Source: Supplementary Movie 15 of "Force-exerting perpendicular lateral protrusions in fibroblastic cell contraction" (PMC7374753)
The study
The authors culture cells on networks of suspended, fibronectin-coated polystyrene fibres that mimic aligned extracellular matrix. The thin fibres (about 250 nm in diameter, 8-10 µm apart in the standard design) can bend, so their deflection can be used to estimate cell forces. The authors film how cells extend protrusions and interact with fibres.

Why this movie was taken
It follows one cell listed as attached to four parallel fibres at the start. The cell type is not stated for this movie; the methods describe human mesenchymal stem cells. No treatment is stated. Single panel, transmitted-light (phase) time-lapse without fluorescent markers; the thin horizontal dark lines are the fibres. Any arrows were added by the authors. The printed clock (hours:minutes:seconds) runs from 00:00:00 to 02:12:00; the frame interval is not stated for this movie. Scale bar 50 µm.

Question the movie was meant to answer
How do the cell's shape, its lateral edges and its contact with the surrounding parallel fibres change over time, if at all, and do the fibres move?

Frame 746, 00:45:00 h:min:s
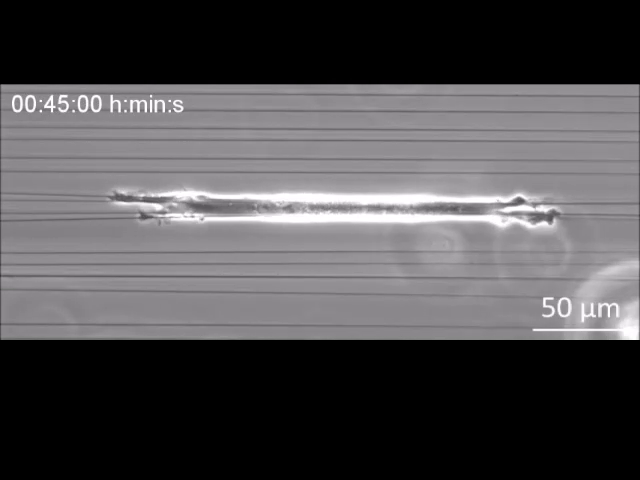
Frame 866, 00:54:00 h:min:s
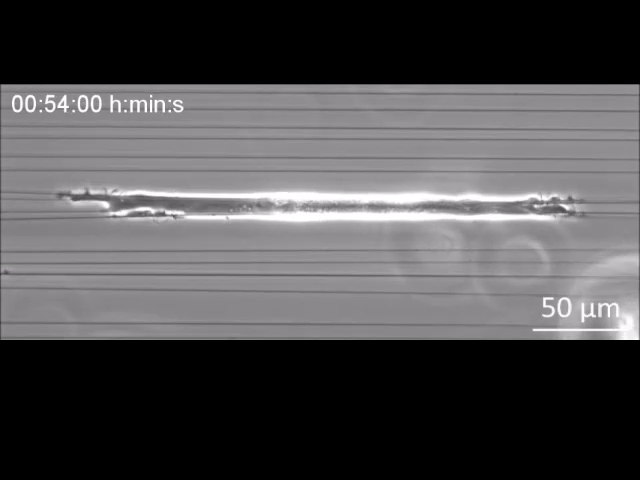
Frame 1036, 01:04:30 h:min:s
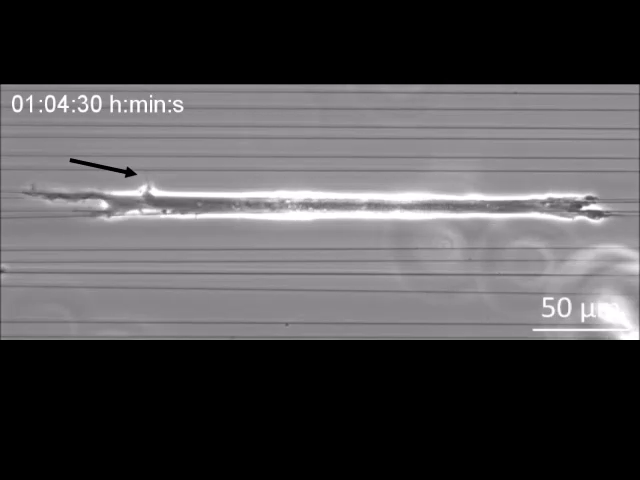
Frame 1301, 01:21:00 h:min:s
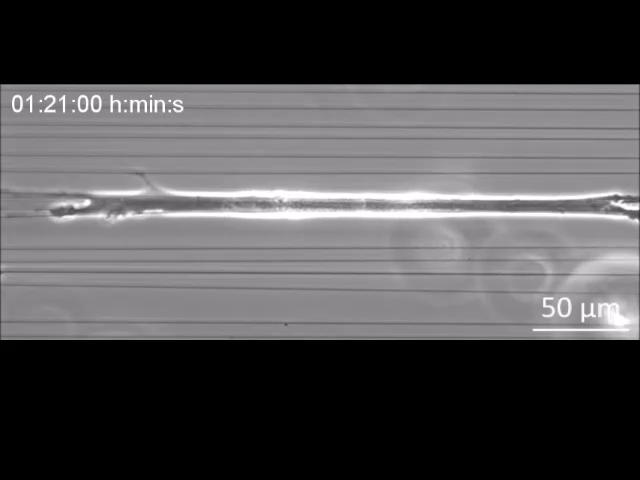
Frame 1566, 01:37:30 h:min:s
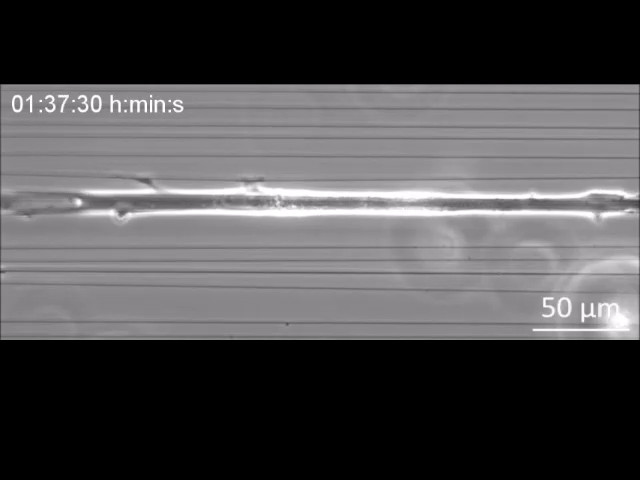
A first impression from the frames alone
The fibre is pulled before any bridge can be seen. Seen: the nearest fibre starts moving toward the cell at about 01:09:00 while the first protrusion is sinking to a stub, and a spanning thread is clear only at about 01:16:30. Fibres farther out stay still. Inference: a process below phase resolution already carries tension, so a very thin thread may transmit micrometre-scale fibre deflection. A retracting protrusion that left its tip attached would look like a failed probe while actually being the successful contact. A pull from a cell beyond the field is the main alternative.

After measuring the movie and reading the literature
A thin cell thread pulls a neighbouring fibre
A hair-thin cell extension reaches the next fibre about ten minutes before that fibre is clearly drawn towards the cell, so the pull does not come before a visible link, although the link is too faint to see in two images while the fibre moves.

What cannot be shown comes first. No membrane dye, faster imaging or laser cut is available, so whether one unseen thread carries the load is untested; and the claim that the fibre moves before any bridge is visible came out false.

The cell sends a protrusion sideways at 57-58 min. At 58.5 min, before the authors' arrow appears, a thin thread from it runs to just under the neighbouring fibre. The broad base then sinks. A faint streak can be followed by eye in most images to 70.5 min.

The fibre's motion is real and the reported start near 69 min stands. Measured against three different fibres farther out, it is 0.2-0.4 um nearer the cell at 69 min, 0.55-0.80 at 72 and 1.1-1.2 at 76.5. The pull peaks at x=140-190 along the fibre, around the later bridge foot at x=142-146, which speaks against a cell outside the field. Farther fibres are not perfectly still: pairs drift by up to 0.33 um, and one across the cell by up to 0.8 um. For that reason a possible weaker pull at 60-67.5 min cannot be claimed.

At 72 and 73.5 min the thread cannot be detected while the fibre keeps moving. This was so for 1 of 2 bridges in 1 movie, in two images, with compression and arrow remnants close by. At the second bridge a weak thread signal precedes the faster pull. Elsewhere, HeLa shows an early local pull at a narrow contact, but the order is hidden by the cell halo; 3T3 shows no pull at twine contact; the seconds-scale movie is ambiguous. Two further movies were viewed but not measured.

The likeliest account is one attached primary twine that starts to pull about ten minutes after contact. Detachment and a second contact remains possible, at about 15%, because of that delay and the changed angle.

The source paper already says twines reach fibres first and plots their forces (Fig. 6a); Fig. 2c shows very faint twines. It counts only deflections of 2 um or more and places contraction after bridge widening. Platelet filopodia pulling across a gap as they retract are described in PMC5668372. What is left is small: one case of a sub-cut-off pull by a nearly invisible thread from a sinking protrusion, which suggests, but does not prove, that such a protrusion need not have failed.

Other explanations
(1) First thread detached, a second unseen or barely seen one attached around 66-75 min: explains the delay, the gap and the new angle. Absence of relaxation is weak evidence against, since no secure pull existed before 69 min. About 15%. (2) Pull from a cell beyond the field: would give a slope with no peak; a peak near the bridge from 69 min speaks against. About 2%. (3) Drift, lens distortion or out-of-plane movement: real here, up to 0.33 um between farther fibres on the same side and up to 0.8 um across the cell; could account for all of the 60-67.5 min shift, but not the 0.5-1.2 um tent from 72 min on. About 1% for the later pull. (4) Another contact of this cell out of focus nearby: about 2%.

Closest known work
PMC7374753 (opened): nearest; same movie, thin twines pull fibres and their forces are plotted. Left over: a local pull of 0.3-1.2 um, below the authors' 2 um cut-off, while the protrusion is low and the thread faint. PMC5668372 (opened, passages): platelet filopodia span a gap to neighbouring fibrin fibres and pull them transversely as they retract; same principle, other cell type. PMC6689027 (abstract only): filopodia adhesions and pulling forces depend on myosin IIA, tested with beads.

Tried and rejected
My first reading, that the fibre starts to move one image after contact at 58.5-60 min, is withdrawn: the shift depends on the reference fibre and lies within control drift. Quadratic profile fits peaked at x=246-345, away from the bridge, with the asymmetric tail; the tent fit was used instead. The first thread score was contaminated by the arrow; the rerun at x=142-152 is not usable as evidence at 61.5-67.5 min (z -1.5 to +0.8). Large shifts at x=140 at 60-66 min are the tracker following the arrow. 3T3 could not be followed after its bridge formed. Lower-side pair profiles are spoiled by debris at the right edge.

